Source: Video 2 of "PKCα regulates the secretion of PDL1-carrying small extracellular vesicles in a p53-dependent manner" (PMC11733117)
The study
The authors use cultured human non-small cell lung cancer cells to study how small extracellular vesicles carrying the immune checkpoint protein PD-L1 are released, by live imaging of fluorescent reporters and by biochemistry.

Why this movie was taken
It is part of the basic description of the PD-L1 reporter. H1299 cells express PD-L1 tagged with pHluorin, a pH-sensitive fluorescent protein that is dim in the acidic interior of multivesicular bodies and bright at neutral pH, as outside the cell. The image is a single greyscale panel of this signal; brighter means more reporter at neutral pH. Live widefield-type imaging (DeltaVision, 60× or 100× objective) at room temperature. The printed clock, read as min:s, runs from 00:00 to 02:58, 90 frames, about 2 s apart. The supplement says playback is 12× normal speed. No scale bar is given. No stimulus is mentioned for this movie, but its absence is not stated. The file is labelled Video 2; a whole-cell view could also suit Video 1, which films the same reporter in the same cell line.

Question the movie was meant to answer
Does the PD-L1-pHluorin signal at the cell surface change over time, and if so where, how fast and for how long?

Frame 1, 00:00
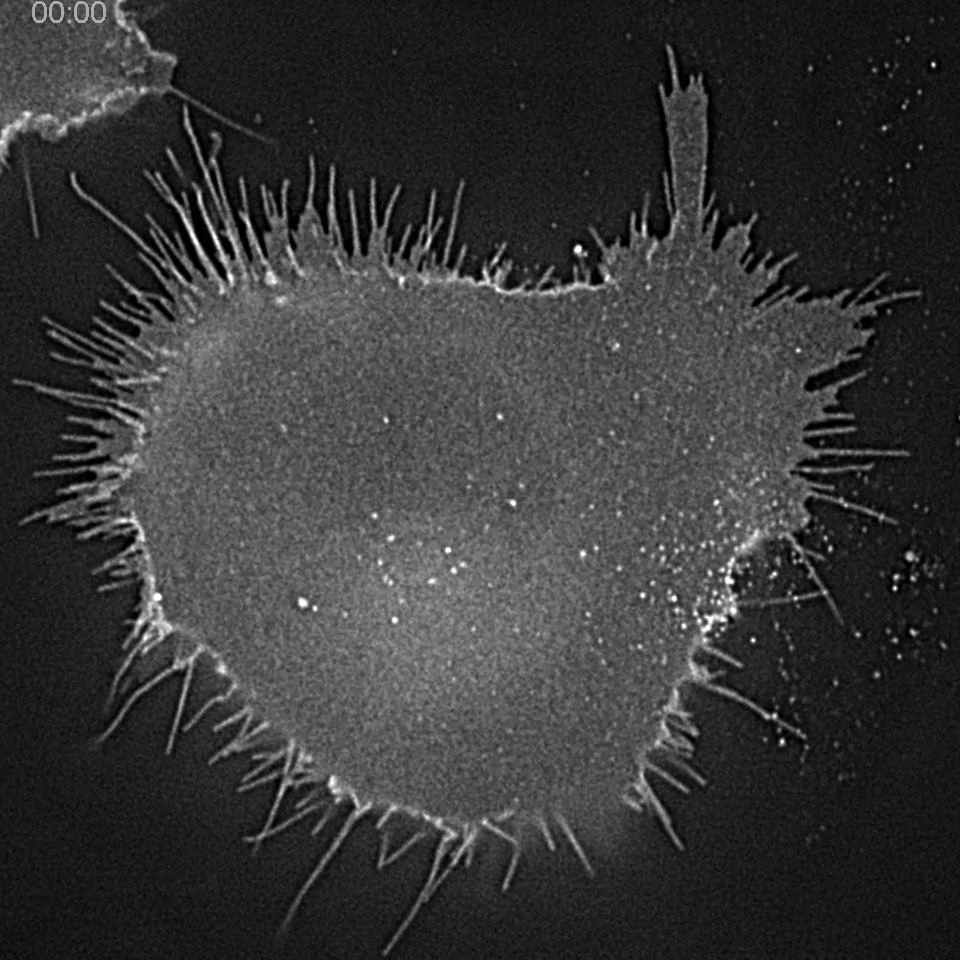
This H1299 lung cancer cell carries PD-L1, a transmembrane ligand that restrains T cells, on its plasma membrane. PD-L1 also enters endosomes, where inward budding packs some of it into the intraluminal vesicles of multivesicular bodies (MVBs). The pHluorin tag, presumably facing the lumen and hence the outside of the cell, is quenched in these acidic compartments. When an MVB fuses with the surface, its lumen neutralises and the tag should light up abruptly as vesicles are released as exosomes. The movie tests whether such events occur, where, and how long their signal lasts.

At the start, the cell is spread and already has abundant surface PD-L1: the reporter covers the membrane almost evenly and runs out along the many filopodia or retraction fibres and one broad protrusion. Bright puncta lie over the cell centre and crowd near the indented edge. They could be recent fusion sites, vesicles held at the surface, or weakly acidic endosomes; one frame cannot separate these. More puncta lie on the substrate beyond that edge, so PD-L1-bearing material is already outside the cell, probably deposited vesicles or membrane fragments left as the edge withdrew. Their origin, including whether this cell made them, is unknown.

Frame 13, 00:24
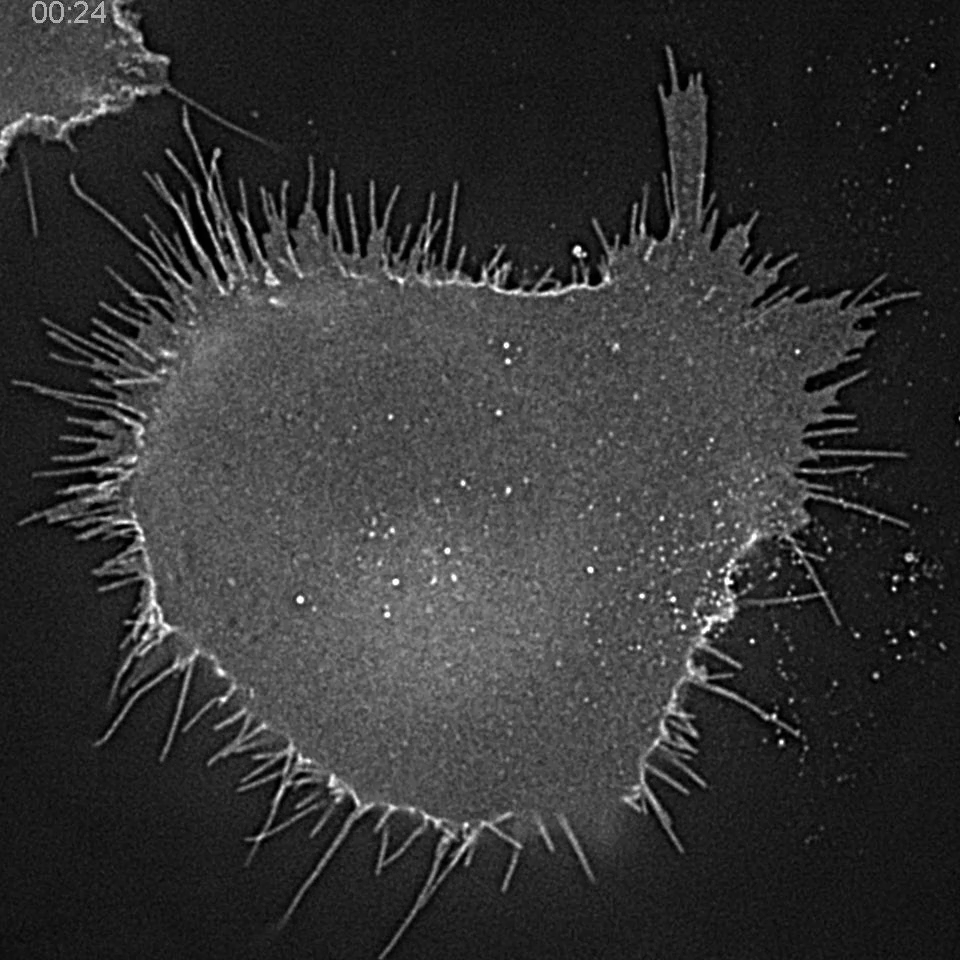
The cell is adding small, bright spots of PD-L1 at neutral pH, which fits occasional MVB fusion. The clearest switches on between 00:12 and 00:14 in a previously blank area nearer the concave margin, holds its place and is still bright at 00:24, when a second lights up right beside it. Both appear without a visible approach, as expected if a quenched lumen opens to the medium. A vesicle moving into focus could look similar.

The first spot's persistence for at least 10 s suggests that PD-L1 stays clustered, probably on released vesicles trapped against the membrane, rather than diffusing away. In other cells a membrane protein delivered by ordinary exocytosis disperses in about 2 s, while CD63 from MVBs stays bright far longer (PMC5839777). Another spot, just above the central cluster, brightens by 00:10 but was faintly visible before and shifts as it brightens, so it is more likely a moving, weakly acidic endosome. Fainter spots come and go within a few seconds.

Many of the starting puncta remain, including the crowd at the indented edge, so they are mostly long-lived. The filopodia and margin barely move. The broad surface signal dims by about 8%, to a similar degree in a neighbouring cell, which points to photobleaching rather than loss of PD-L1.

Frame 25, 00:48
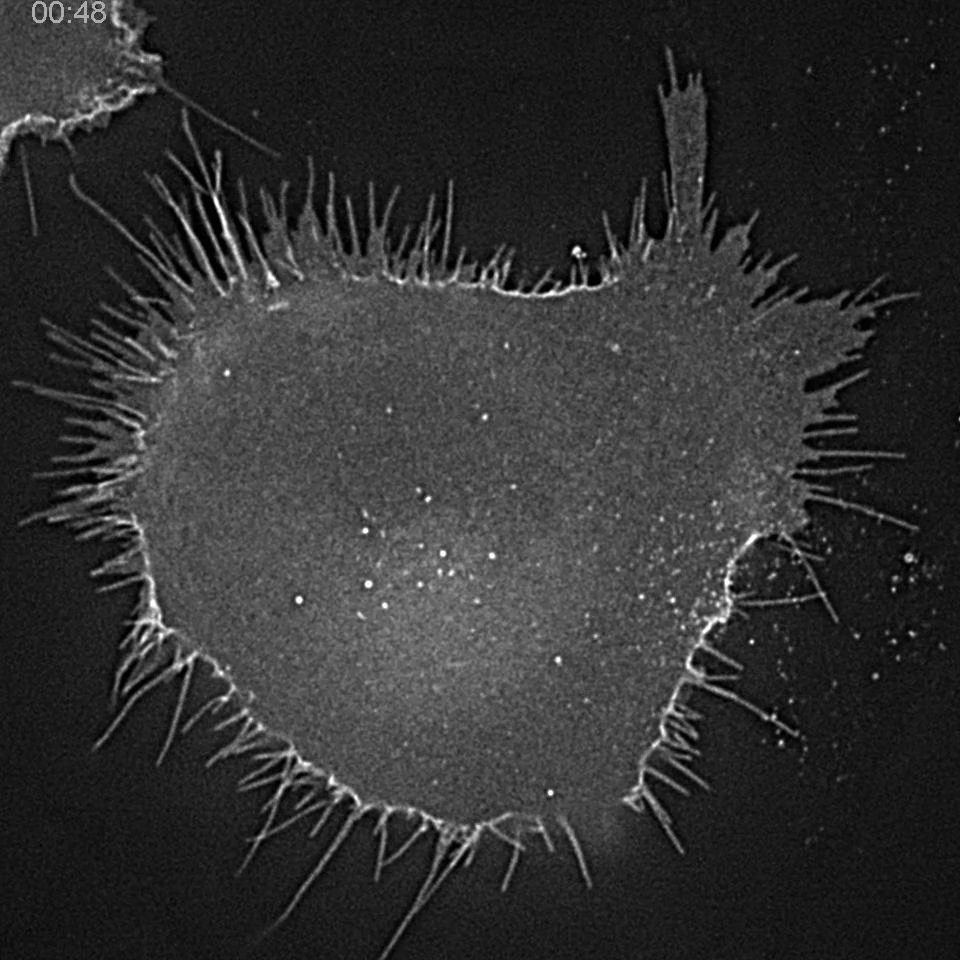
The cell keeps turning over its neutral-pH PD-L1 spots: new ones appear as older ones fade. Of the pair near the concave margin, the later spot is gone by 00:32, about 8 s after it appeared, while its neighbour dims gradually and is still visible at 00:48. If both are MVB fusions, released vesicles are probably escaping, or PD-L1 is spreading into the membrane, at different rates. Reacidification after recapture would also dim them.

Candidate fusions are scattered across the cell. Near the lower edge one switches on at 00:28 at full brightness, stays fixed, then fades away by 00:42; another follows there at 00:44. One at the lower-left margin appears by 00:30 and is faint by 00:48. At 00:48 a bright, fixed spot comes on at the left end of the central cluster, with no visible approach.

Transport is also evident. A bright spot that had sat almost still between the cluster and the indented edge since the start sets off at about 00:42 and runs toward the cluster, probably an endosome on a cytoskeletal track; holding still therefore does not prove release. A spot near the left margin shifts and flickers. At the indented edge, puncta over the cell dim, whereas many beyond it stay put, as expected for deposited material.

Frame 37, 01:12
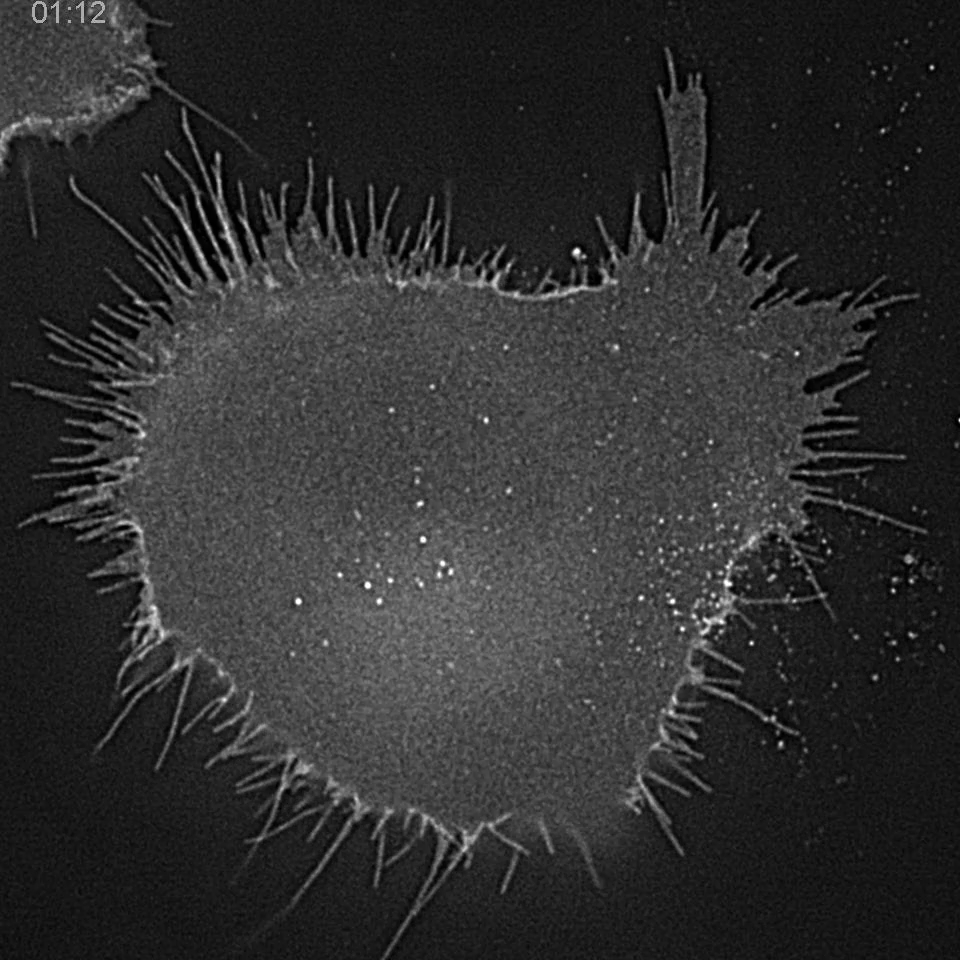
The cell keeps switching a few neutral-pH PD-L1 spots on and off, but it also carries other bright spots about. The spot that came on at the left end of the central cluster at 00:48 stays fixed and undimmed through 01:12, as expected for an MVB fusion whose vesicles stay trapped. A fainter spot appears over the upper cell body between 01:02 and 01:04 and also holds its place. The spot near the left margin is gone by 00:52, and so is the lower-edge spot, which lasted only about 6 s.

The bright spot already running toward the cluster arrives by about 00:54, having crossed almost a quarter of the cell's width in 12 s. It pauses there, then shifts again by 01:10, while two neighbours barely move. A directed run at this speed, after a long stationary phase, is more likely a weakly acidic endosome on a cytoskeletal track than a fusion site, though a vesicle riding the outer membrane is possible.

Puncta at the indented edge sharpen after 01:04 on both the cell and the substrate as the rim blurs, which indicates a focus shift, not a burst of release. Their earlier dimming may also have been focus, and many probably lie beneath the cell as deposited material. The diffuse surface signal fades a further 8% or so, evenly, as bleaching would make it.

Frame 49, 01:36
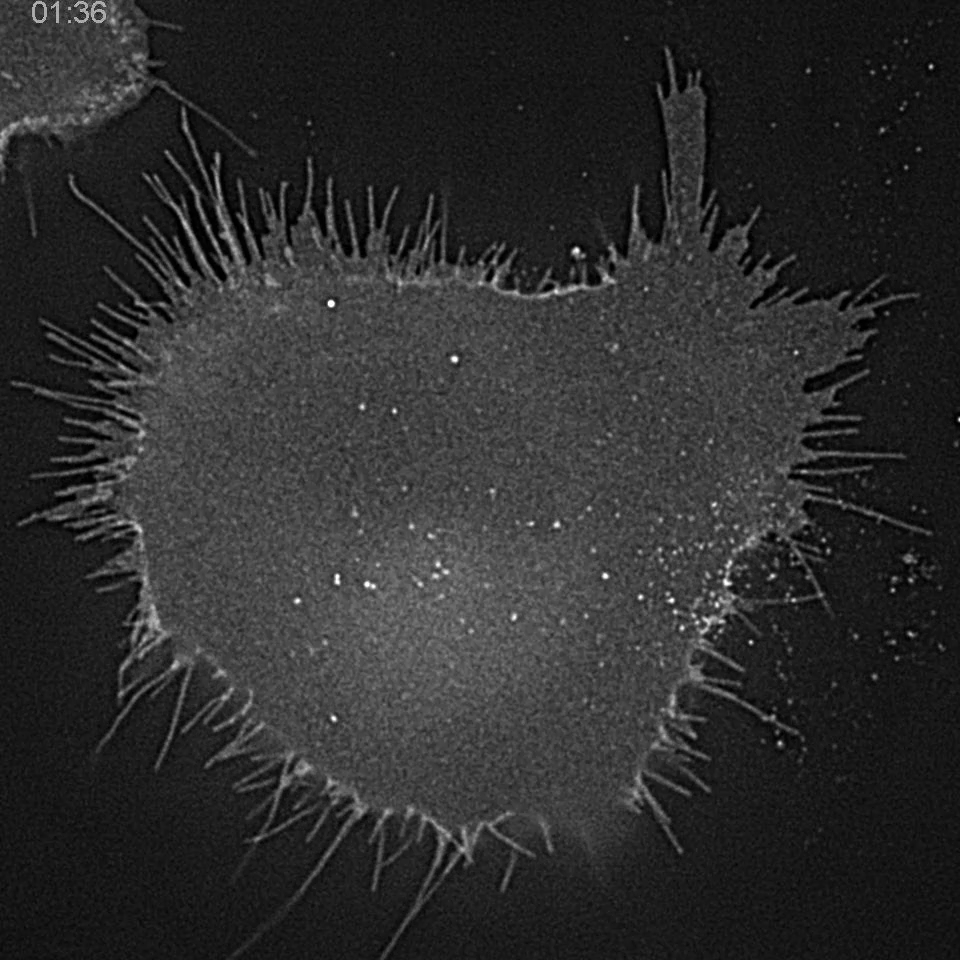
The cell has now produced its clearest candidate MVB fusions. Just inside the upper margin, a spot switches on between 01:14 and 01:16, reaches full brightness by 01:18 and holds its place through 01:36, at least 20 s. To the right of the central cluster another lights up at about 01:22 and stays fixed. A third lights up deeper in the upper cell body between 01:24 and 01:26 and also stays put. Abrupt onset without a visible approach fits a quenched lumen opening to the medium, and persistence suggests vesicles remaining at the fusion site. Another spot appears in the lower cell by 01:18 and persists, so candidate sites remain scattered. One flash left of the cluster, at 01:26, lasts no more than about 2 s, as a brief opening or a passing vesicle might.

Meanwhile, a spot in the upper cell body that had been bright and almost still since the start begins to move at 01:14. It runs parallel to the upper margin, passes a stationary neighbour and stops by about 01:30, after about a fifth of the cell's width. This directed run is probably motor-driven transport of a weakly acidic endosome. It passes close to the faint upper-body spot that came on at 01:04, which fades in place and is gone by about 01:22, so that one remains a possible short-lived fusion.

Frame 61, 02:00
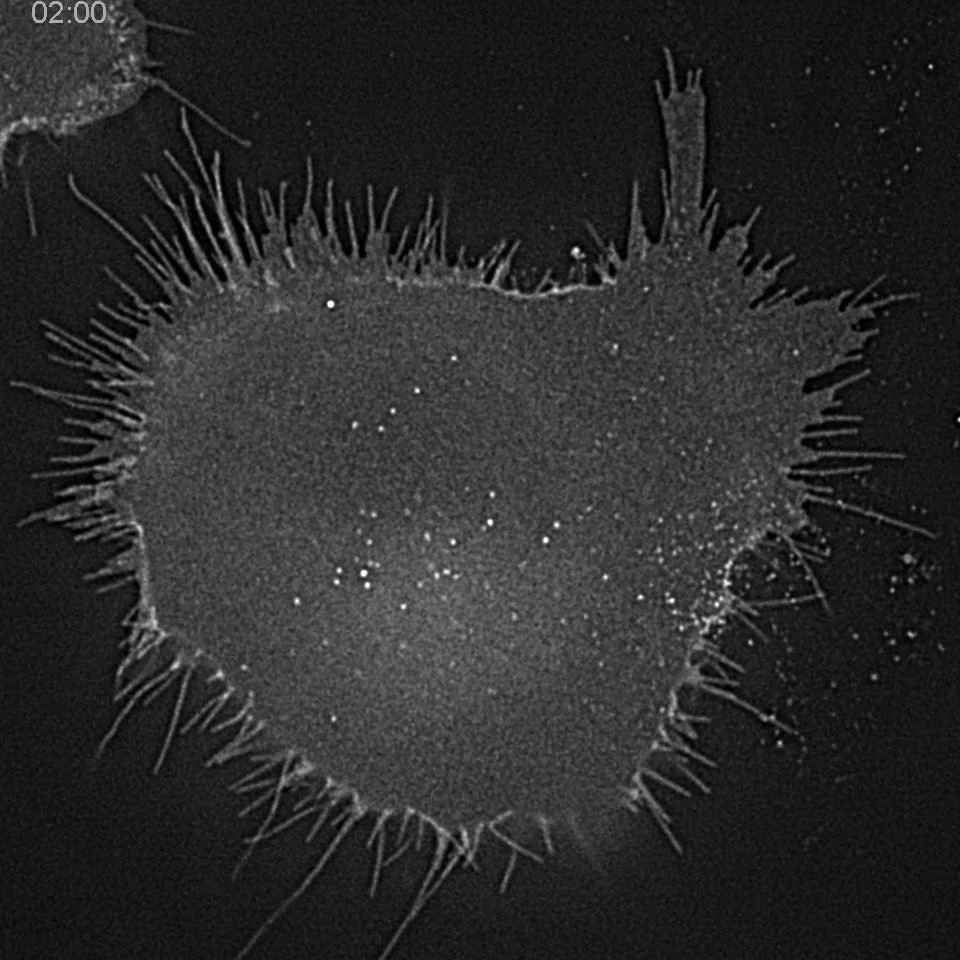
The cell is now switching on neutral-pH PD-L1 spots more often, mostly in its upper and central body. The strongest fusion candidate lights up between 01:40 and 01:42 near the second upper-body spot. It is brightest when first seen, then fades in place to about half or less by 02:00. That fits a quenched MVB lumen opening to the medium, followed by vesicle escape, PD-L1 spreading into the membrane or reacidification. Two fixed spots follow in the central body between 01:48 and 01:52, another at 01:54 that quickly dims, and one at 02:00 beside the spot that has held the left end of the cluster since 00:48.

The earlier candidates now differ in lifetime. The upper-margin spot has held its place for at least 44 s with little loss, probably vesicles still tethered at the surface, and the spot right of the cluster also persists. The deeper upper-body spot dims markedly after about 28 s, and the lower-cell spot fades too. Some dim spots shift position, so moving endosomes still contribute; the small, short sample cannot establish a lasting rise in release.

The diffuse surface signal does not rise with these events. It fades by several per cent, equally over the cell body and a neighbouring cell, so bleaching outweighs anything the spots add.

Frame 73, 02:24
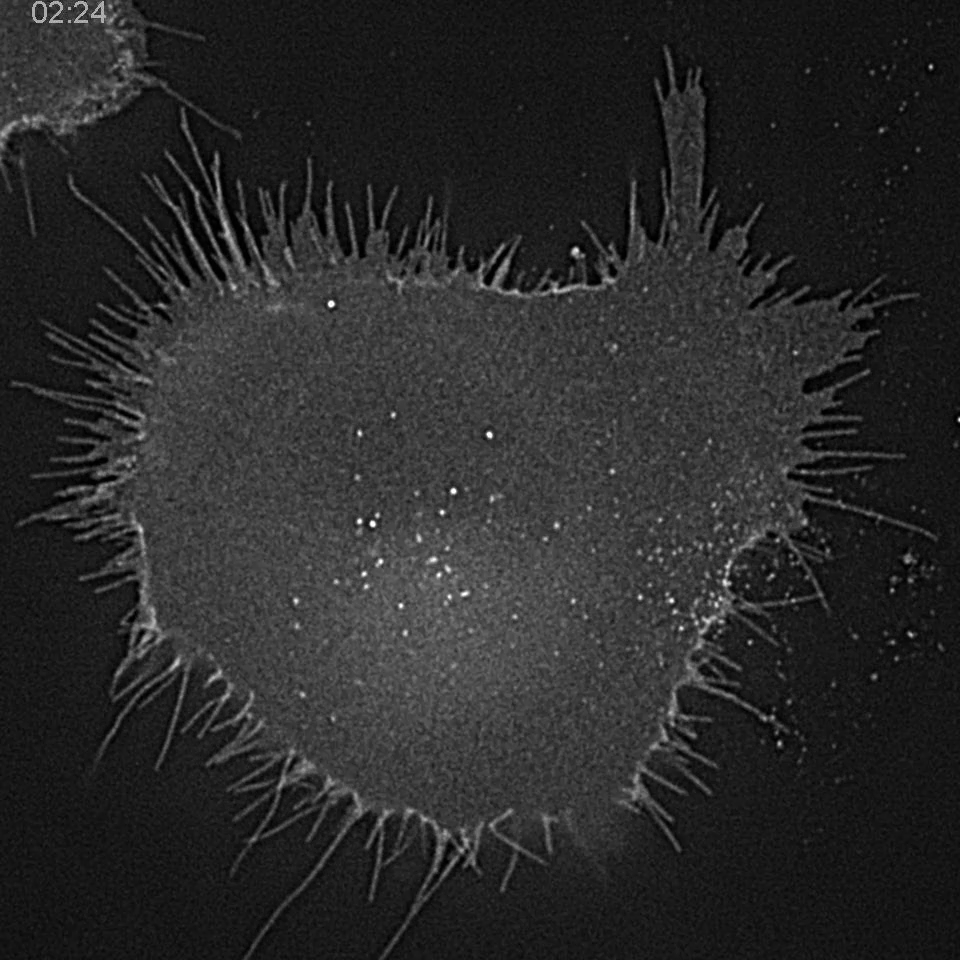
The cell continues probable MVB fusion mainly in its central body, while the earlier upper-body group fades. Its strongest new candidate switches on left of the central cluster between 02:00 and 02:02 and stays fixed and bright through 02:24. Two more light up above the cluster between 02:16 and 02:20. One is elongated at first and round by 02:22, so it may have moved or been two spots.

PD-L1 leaves these sites at different rates. The bright central spot seen at 02:00 holds for about 16 s, then loses nearly half its signal by 02:24. The deeper upper-body spot and the candidate of 01:42 have each disappeared after about 36 s. The upper-margin spot has lasted at least 68 s, and the one at the left end of the cluster about 96 s, though it is now dimming. Such endurance suggests trapped vesicles rather than PD-L1 free to spread in the membrane. Only two of five upper-body spots remain clear.

From 02:16, smeared spots rearrange within the cluster, probably mobile, weakly acidic endosomes, so not every flash there is release. The diffuse surface signal keeps fading slowly and evenly, as bleaching would make it, with no added rise; each event probably adds little to a large pool.

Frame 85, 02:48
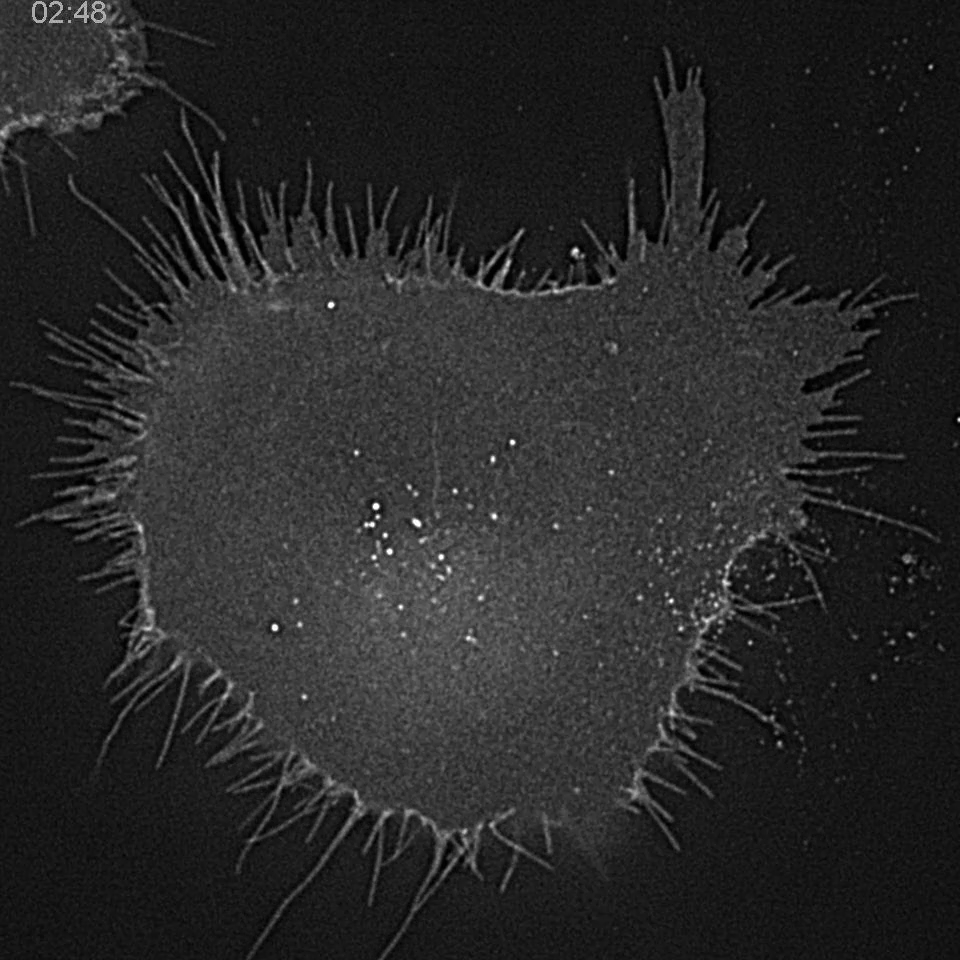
The cell goes through another busy run of probable MVB fusions, comparable to the one before 02:00 and still mostly in and around the central cluster. Between 02:28 and 02:32, one site switches on just above the bright spot left of the cluster and another well apart toward the lower-left margin; both stay bright and fixed through 02:48. More appear below the first by 02:34 and in the upper right of the body by 02:40. Such lasting clusters fit vesicles held at the surface. Clustering may reflect where MVBs are delivered, but that is a guess.

Signal loss remains uneven. One bright spot above the cluster, seen at 02:24, is gone by 02:36, about 16 s after it appeared, while its partner persists. The spot at the left end of the cluster finally fades out after 02:40, about 112 s after it switched on. The upper-margin spot has now lasted at least 92 s.

Transport continues alongside: remaining upper-body spots shift position, so not all can be fixed release sites. Elongated spots appear by 02:40, one becoming rounder in place. A faint line above the cluster at 02:48 could be a membrane tubule or a fast vesicle's track. The diffuse surface signal continues its slow, even fading.

